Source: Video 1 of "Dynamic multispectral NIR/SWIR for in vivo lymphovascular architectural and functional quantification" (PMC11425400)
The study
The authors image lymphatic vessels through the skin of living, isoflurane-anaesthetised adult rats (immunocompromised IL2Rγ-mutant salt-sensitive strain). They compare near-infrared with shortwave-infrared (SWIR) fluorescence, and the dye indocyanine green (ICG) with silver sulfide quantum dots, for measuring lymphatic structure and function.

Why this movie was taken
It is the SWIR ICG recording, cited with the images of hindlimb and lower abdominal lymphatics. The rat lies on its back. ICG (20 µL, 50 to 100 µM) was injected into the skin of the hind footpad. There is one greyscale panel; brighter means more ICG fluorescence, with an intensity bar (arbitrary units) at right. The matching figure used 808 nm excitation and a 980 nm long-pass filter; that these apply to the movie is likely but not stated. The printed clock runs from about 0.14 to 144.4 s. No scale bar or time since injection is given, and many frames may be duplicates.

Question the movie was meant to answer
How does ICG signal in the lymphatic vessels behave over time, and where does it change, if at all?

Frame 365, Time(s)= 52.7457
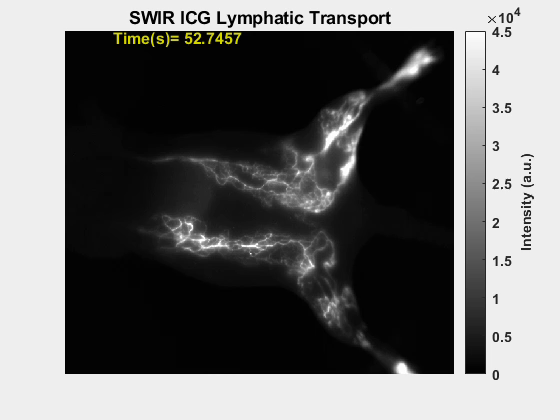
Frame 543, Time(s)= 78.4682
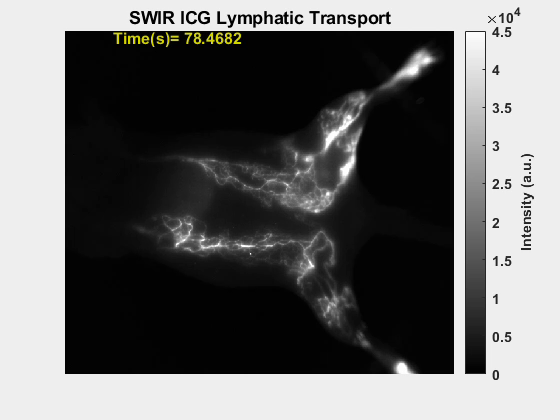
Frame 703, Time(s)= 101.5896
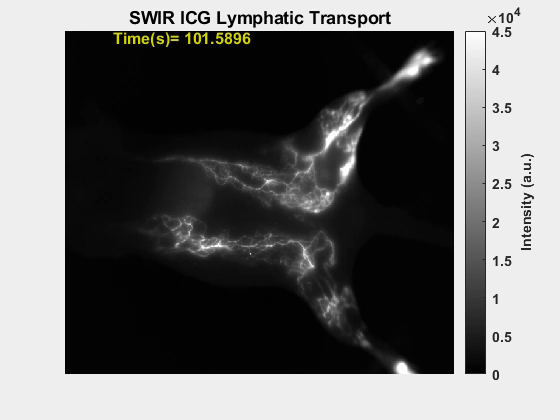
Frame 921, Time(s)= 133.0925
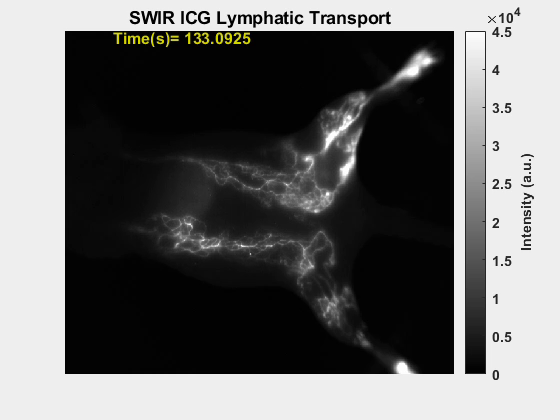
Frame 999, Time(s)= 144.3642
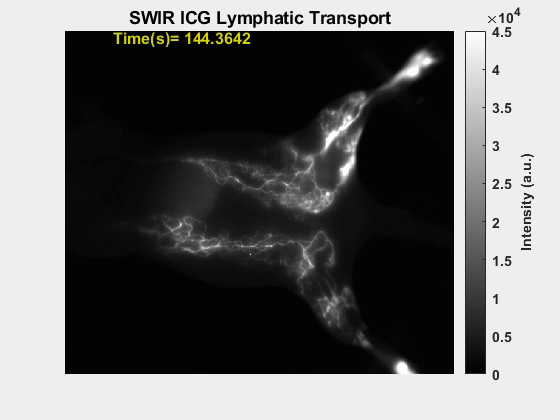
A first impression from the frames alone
The pre-tuft segment stops following its upstream pump: packets leave the groin but are dropped, merged or held before the tuft. Seen: in the kymograph, early pulses at this segment come about 6 to 8 s apart on a background that stays bright between them. Later arrivals are sparser, with dark gaps. Around frames 755-810 and 825-875 the segment holds dye for about 7 s and then empties abruptly. It then stays dim until a brief pulse near frame 972, although about 19 packets cross the arch over the movie and two close pairs leave at 105/110 s and 121/126 s. Inference: hold time varies from about one second to many, and the release is sudden, so this segment probably has its own contraction trigger rather than passively relaying each packet. Close pairs followed by a missed beat resemble intermittent conduction block between pumps in series. The alternative is that dilute packets are simply too dim to see here.

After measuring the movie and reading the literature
Lymph packets sometimes stall between serial vessel pumps
In one lymph vessel of a living rat, all 19 dye packets leaving the groin reached the middle of the trunk, but 2 of them, each following closely behind another, were held there for about 5 to 10 seconds, and the next stretch emptied only about 16 times, not always in step with the packets; the cause was not tested.

Collecting lymphatics are chains of small pumps. Does the stretch before the looped tuft obey the pump upstream? The tests that would give a cause (vessel diameter, pressure, electrical recording, a second rat) cannot be run here, so the cause is untested.

Upstream, relay is faithful: 19 of 19 packets leaving the arch reach the mesh in mid-trunk. The reader's late plateaus, abrupt emptyings and long dim gap are there. But no packet is seen to be dropped. Packets are held and merged, the close followers slightly upstream of the point the reader sampled.

Two of 19 packets are held in the mesh, for about 5 and 10 s; the usual passage is 1.4-2.6 s. They are the second members of the two closest pairs, 4.3 s behind their leaders; three packets following at 5.2-5.5 s passed. The chance is 1 in 153, post hoc. The two also travelled slowest, but across all packets spacing does not significantly predict transit time. Held dye stays about as bright as passing dye.

Beyond the mesh, about 16 emptyings serve 19 packets. None of 15 intervals is under 6 s, against 5 of 18 upstream. Only 10 of 19 packets have an emptying at the expected delay, and mismatches begin in the first seconds. Counts at neighbouring positions vary with threshold.

Once, at 117 s, the segment emptied well before the next upstream packet came, spreading both ways along the traced line. The tuft base emptied at about that time or slightly earlier, so a wave coming back from the tuft is as open as a local trigger. The other long stall was cleared by the next packet.

Several measurements count against simple electrical block. Three packets failed at the pre-tuft point 6.9, 7.4 and 11.7 s after its last emptying. The other limb's clearest stall followed a long gap and a weak packet. Transit slows over the movie and both stalls are late, although a packet between them passes normally. A full downstream segment or unopened valve fits about as well, and some dye enters side lanes. Motion and repeated frames are excluded; early near-saturation exaggerates the late change.

The source paper reports only boluses and velocities; its two-site plot shows paired pulses. Partial conduction, backward waves and weaker entrainment in vivo are known (PMC12148206). What is left is a packet-by-packet case in one vessel of one rat, with a suggestive link to close spacing.

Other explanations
1) Dilute packets merely too dim: counts against it are 2/2 held packets at 128-137 grey in the mesh against 136-156 for two passing packets; about 5% for the long stalls, but weak emptyings at s=114 could be under-counted (two more at low threshold). 2) Mechanical hold, a still-full or higher-pressure downstream segment or a valve that a weak packet cannot open: fits packet 15 sitting at s=104-114 with 16 held behind it, and the weak stalled packet in the other limb; about 40%, may coexist, not separable here. 3) Diversion through parallel mesh lanes: some dye enters the y~239-241 lane; about 15% as contributor. 4) Slowing with time: transit rises with time (rho 0.53, p 0.02) and both stalls are late, which favours it; packet 17 passing between them and loss of significance without the two (rho 0.38, p 0.14) weaken it; about 25% as contributor. 5) Retrograde wave from the tuft rather than a local trigger at 117 s: about 35%. 6) Motion, saturation, repeated frames: excluded for late stalls, but early near-saturation hides gaps and exaggerates the early-steady, late-gappy contrast.

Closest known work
Nearest opened: PMC12148206 (passages; isolated rat mesenteric vessels): contraction waves normally run the whole vessel but can extinguish part way, more so under imposed flow; antegrade and retrograde waves; says ex vivo vessels are more entrained than in vivo ones (citing Zawieja 1993, Crowe 1997 and others, which I did not open); describes a model where neighbours contract unless refractory. Same: partial conduction, backward waves, irregularity in vivo. Left as new: packets matched one by one through rat skin, with two held behind a branching mesh and both being the closest followers. PMC7600536 (passages): start sites and wave direction mapped in mouse popliteal vessels in vivo and ex vivo, favouring downstream sites; no held packets in the passages read. PMC12425481 (passages): colliding waves said to impair transport. PMC10692214 (passages): model of abnormal propagation. PMC3744037 and PMC13568506 (passages): rat near-infrared packet frequency, the latter under isoflurane; no serial-site matching in the passages read. PMC4785392 (passages): contraction and valve sequence in mouse flank vessel.

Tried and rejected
Loss of packets before mid-trunk (19/19 found at s=84-88). Too dim to see, for the two long stalls. Smooth interval-dependent slowing of every packet (rho -0.32, p 0.20; -0.03 without the two). A fixed refractory rule at s=114 (packets 12, 15 and 16 fail at 6.9, 7.4 and 11.7 s). Onset at frame 400. Counts at s=104, 108 and 116, which depend on threshold. A firmly local origin for the 117 s event, withdrawn because the tuft empties about then. Not run: measured intervals and holds in the other limb, full-rate (6.9 Hz) timing, second rat, vessel diameter.

